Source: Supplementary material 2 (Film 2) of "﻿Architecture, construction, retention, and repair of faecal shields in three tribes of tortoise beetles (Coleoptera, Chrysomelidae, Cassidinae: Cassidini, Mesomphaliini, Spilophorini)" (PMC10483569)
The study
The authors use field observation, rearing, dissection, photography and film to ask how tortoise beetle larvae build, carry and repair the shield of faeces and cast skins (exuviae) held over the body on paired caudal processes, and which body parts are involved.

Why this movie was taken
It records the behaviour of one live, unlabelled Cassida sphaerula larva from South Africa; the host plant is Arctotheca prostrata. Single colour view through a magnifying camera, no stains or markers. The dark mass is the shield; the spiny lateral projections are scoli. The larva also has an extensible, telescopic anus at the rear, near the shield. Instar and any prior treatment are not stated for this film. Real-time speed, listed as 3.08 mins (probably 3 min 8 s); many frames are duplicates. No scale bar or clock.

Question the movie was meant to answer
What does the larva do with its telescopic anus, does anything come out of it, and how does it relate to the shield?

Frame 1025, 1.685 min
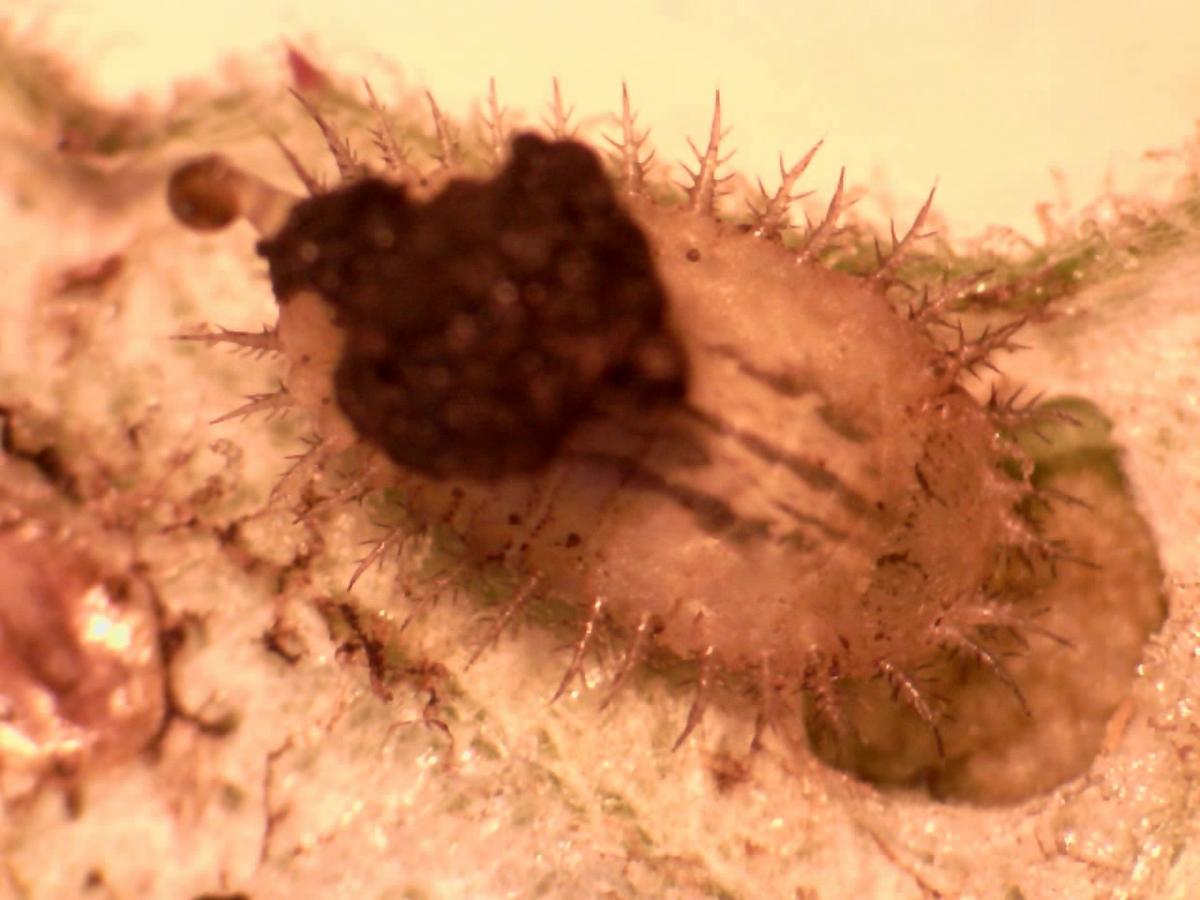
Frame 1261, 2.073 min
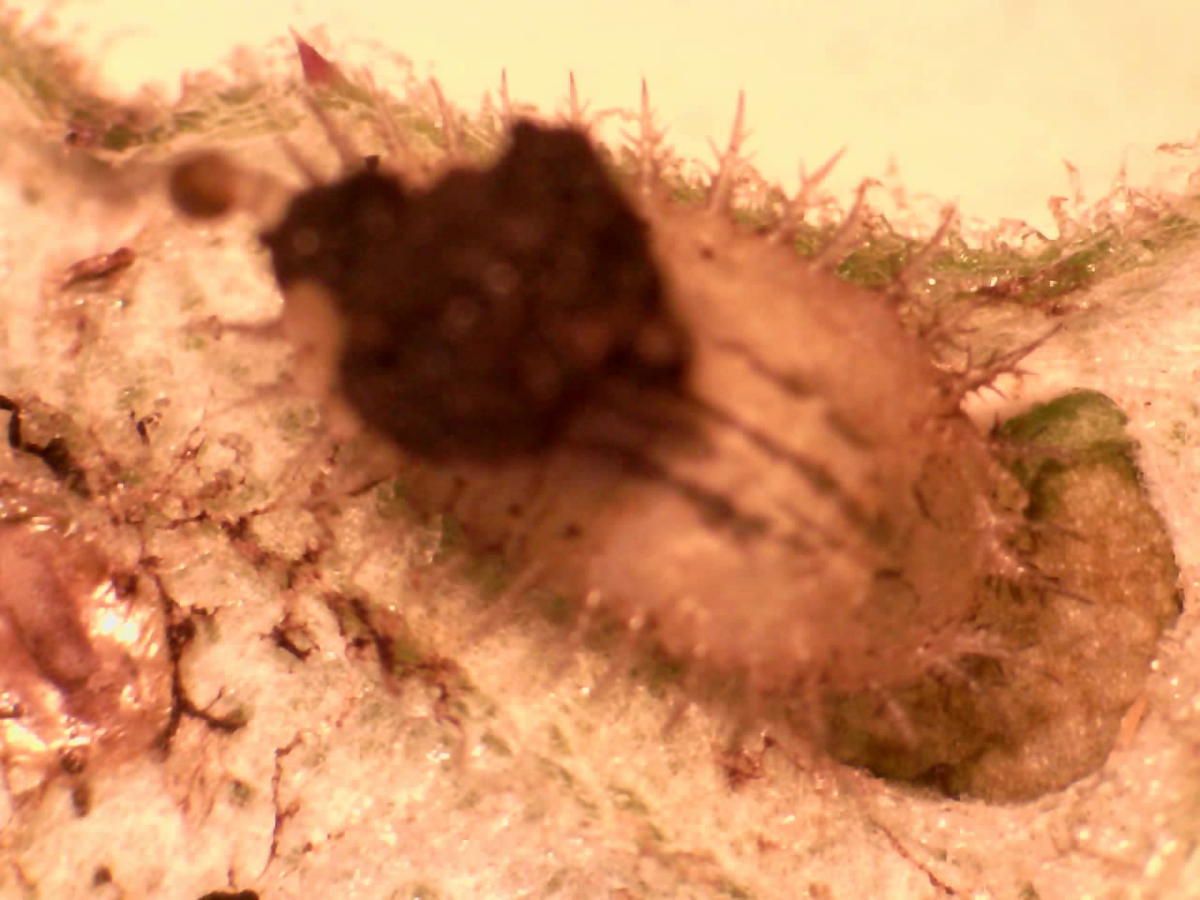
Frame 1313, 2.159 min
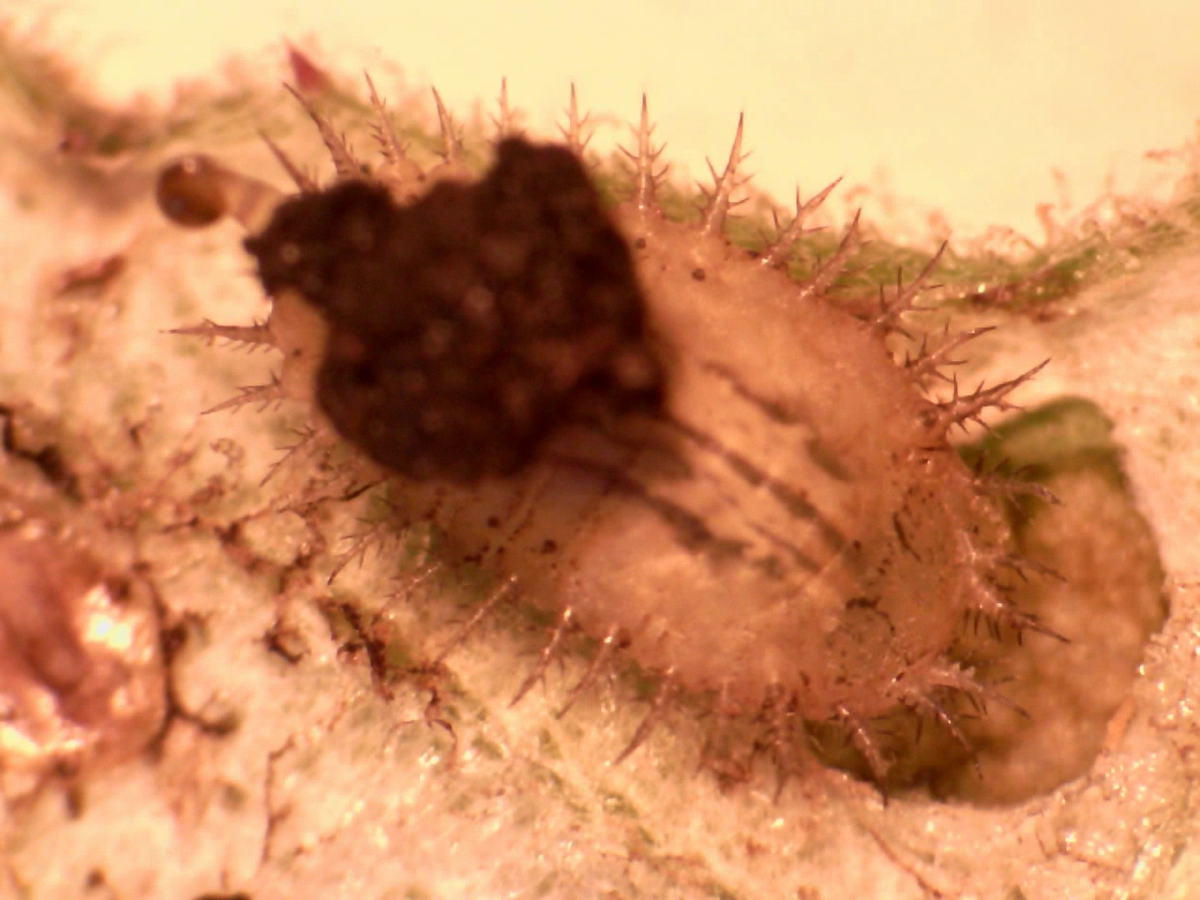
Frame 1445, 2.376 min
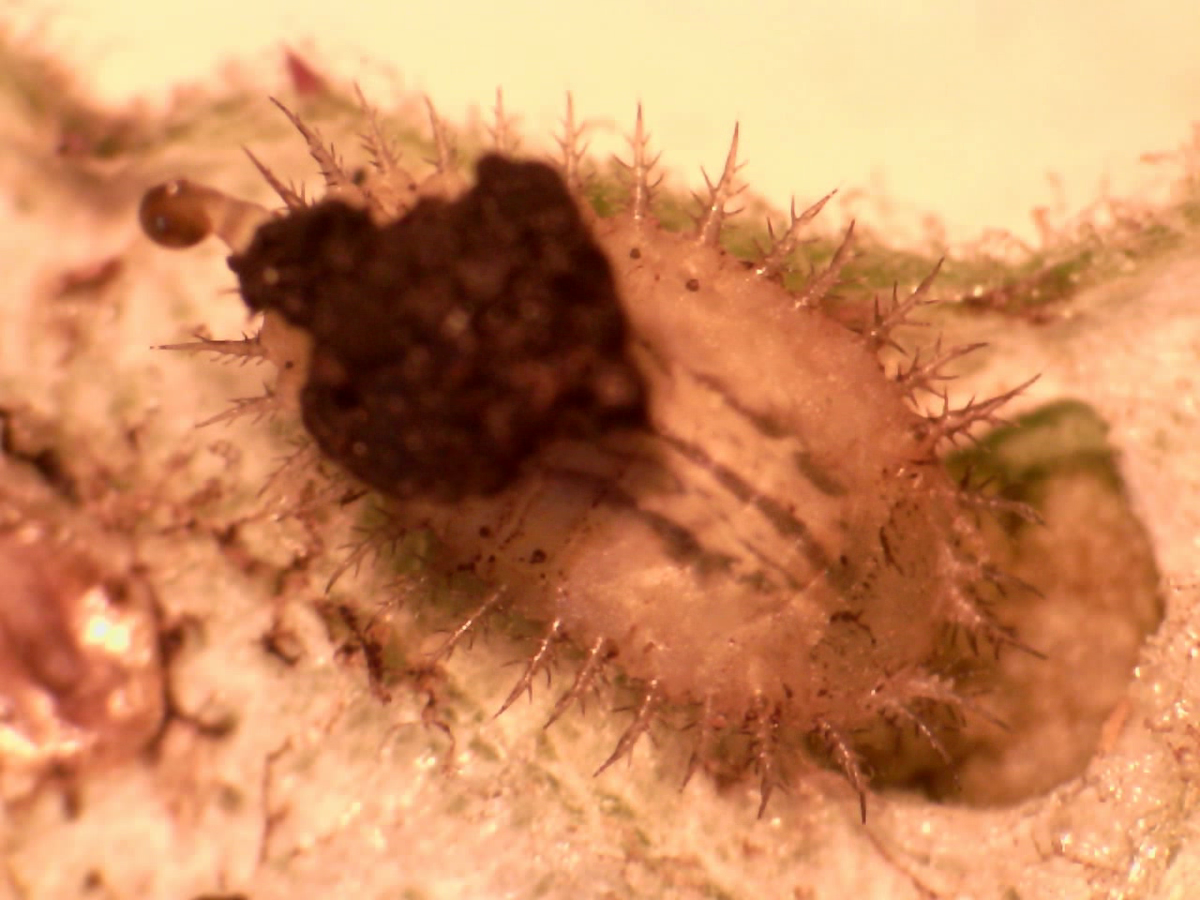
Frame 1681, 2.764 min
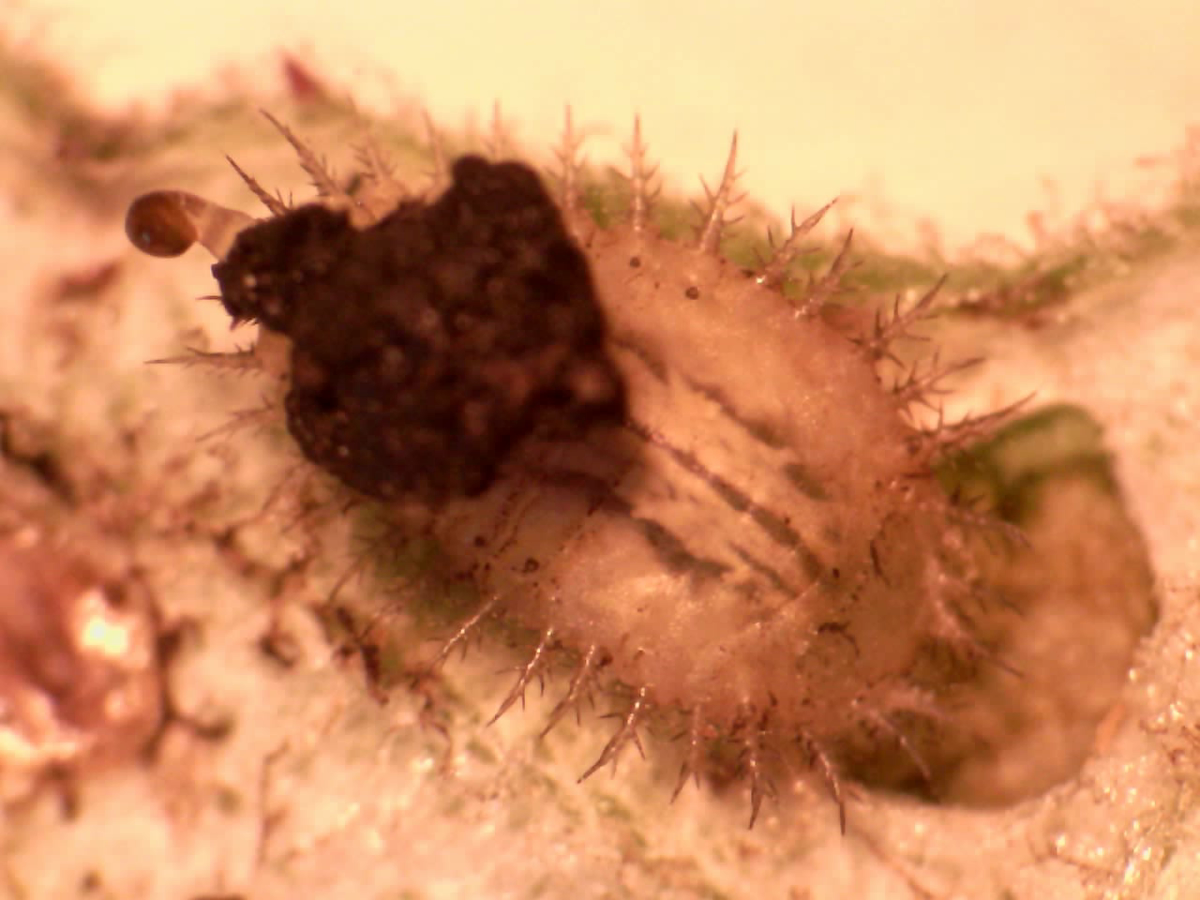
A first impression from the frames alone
The larva holds a hanging fluid drop for about a minute and a half or more without dropping it or touching it to the shield. Frames show the bead from about 1.36 min to the end, enlarged once near 1.66 min, at a nearly fixed distance from the shield, which gains nothing visible. Cassidine larvae in general use the anus to add faeces to the shield, so prolonged holding is not explained by simple deposition. Inference: the drop could be a deterrent display, excess water, or wet shield material being held or thickened before placement.

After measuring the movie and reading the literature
Beetle larva holds a liquid anal drop
In one filmed bout, one tortoise beetle larva filled a brown liquid drop at the tip of its extended anus in quick pulses, then held it visibly clear of its faecal shield for at least 85 seconds, until the film ended before showing where the drop went.

What cannot be tested comes first: this is one larva in one bout, the film ends before the drop's fate, and there is no undisturbed comparison. No function can be read from it.

What is seen is clear. The anus tube is already extended, pale and with a small dark tip, when the film opens. At about 77-80 s brown fluid runs down it and forms a bead by frame 829; a second pulse follows within about a second. After roughly 15 s a third pulse arrives, sits briefly as a separate lobe and merges with the old bead within about 0.4 s, so the material is liquid rather than paste. No comparable darkening of the tube occurs in the 216 decoded frames afterwards.

The drop is then held. It is present in 262 of 262 decoded frames from 829 to the end. After the last filling its visible gap to the shield is 29.7-47.0 px in 216 of 216 frames, about half a drop diameter, and stays open at four different thresholds. Two earlier low values are fluid inside the tube. The hold is at least 103 s from the first bead and 85 s from the last enlargement.

Three measurements run against a perfectly steady picture. The gap narrows from 38 to 30 px, which view or posture could cause. Measured area dips by about a third at frames 1181-1300, where the image is visibly out of focus, then recovers. Shield area varies too much with focus to exclude a small gain. The shield's underside is hidden, and 'hanging' is not shown.

So the first reader's observation stands, with filling in at least three pulses added. Its interpretation is untested: a pause before deposition is enough to explain the clip.

The paper reports droplets and cites this film, saying they are applied and 'quickly absorbed'. The deposited film does not show that: its drop is visibly unabsorbed for the remaining 85 s or more. The authors may have seen absorption in other footage, since the text says 'films' (inference). Six figure plates opened show no held liquid drop. Film 1 shows none in sampled frames, including some with the rear exposed, but films another behaviour. Searches found no open description of a held anal drop in tortoise beetle larvae; older studies were out of reach.

My reading is ordinary droplet excretion, cut off before probable transfer to the shield (about 65%). What remains is modest: pulsed filling, a timed hold, and a mismatch between the text and its cited film. Complete bouts, disturbed and undisturbed, would settle it.

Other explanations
1. Deterrent or disturbance response to filming (about 12%). For: drop displayed beyond the shield. Against: no stimulus or attacker seen; no undisturbed comparison exists. 2. Drop later drawn back in, for example water recovery (about 8%). For: it stays joined to the tube. Against: no withdrawal or clear size loss over 85 s. 3. Excess water later dropped on the leaf (about 8%). For: large and liquid. Against: not released in the film. 4. Thickening by evaporation before placement (about 4%). For: slight late darkening. Against: no clear shrinkage; darkening not separable from focus and exposure. 5. Hidden transfer to the shield during the hold (about 3%). For: the tube base and shield underside are hidden. Against: visible drop stays round, size stable, gap open in 216 of 216 frames.

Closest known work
Nearest: PMC10483569 (opened), the same film and droplet. Same: liquid drop from the telescopic anus. Left as new: pulsed filling, a timed hold of at least 85-103 s in one bout, and the mismatch with 'quickly absorbed'. PMC12475907 (opened, passages): Podontia larvae put faeces and fluid straight on the back from a simple dorsal anal pore; no held drop in those passages. PMC10991028 (opened, passages): faecal shields and ants in Lilioceris; no held anal drop in those passages. PMC5268442 (not opened, abstract only): weevil shield attachment. Older cassidine studies cited by the source (Gomez 1997, 1999; Flinte 2009) were not accessible here and may describe such drops.

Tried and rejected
Drop shrinkage at 1181-1300: coincides with defocus, recovers. Contact at 1001-1005: fluid in the tube joined by the threshold. Slow approach to the shield (38 to 30 px): real in the measure, but confounded by focus, view and posture, so not read as behaviour. Shield growth from dark area: dominated by focus and framing. Darkening as thickening: not separable from exposure. A dark blur beside the shield at frames 33-49: unidentified, long before the drop. Film 1 as control: different behaviour.

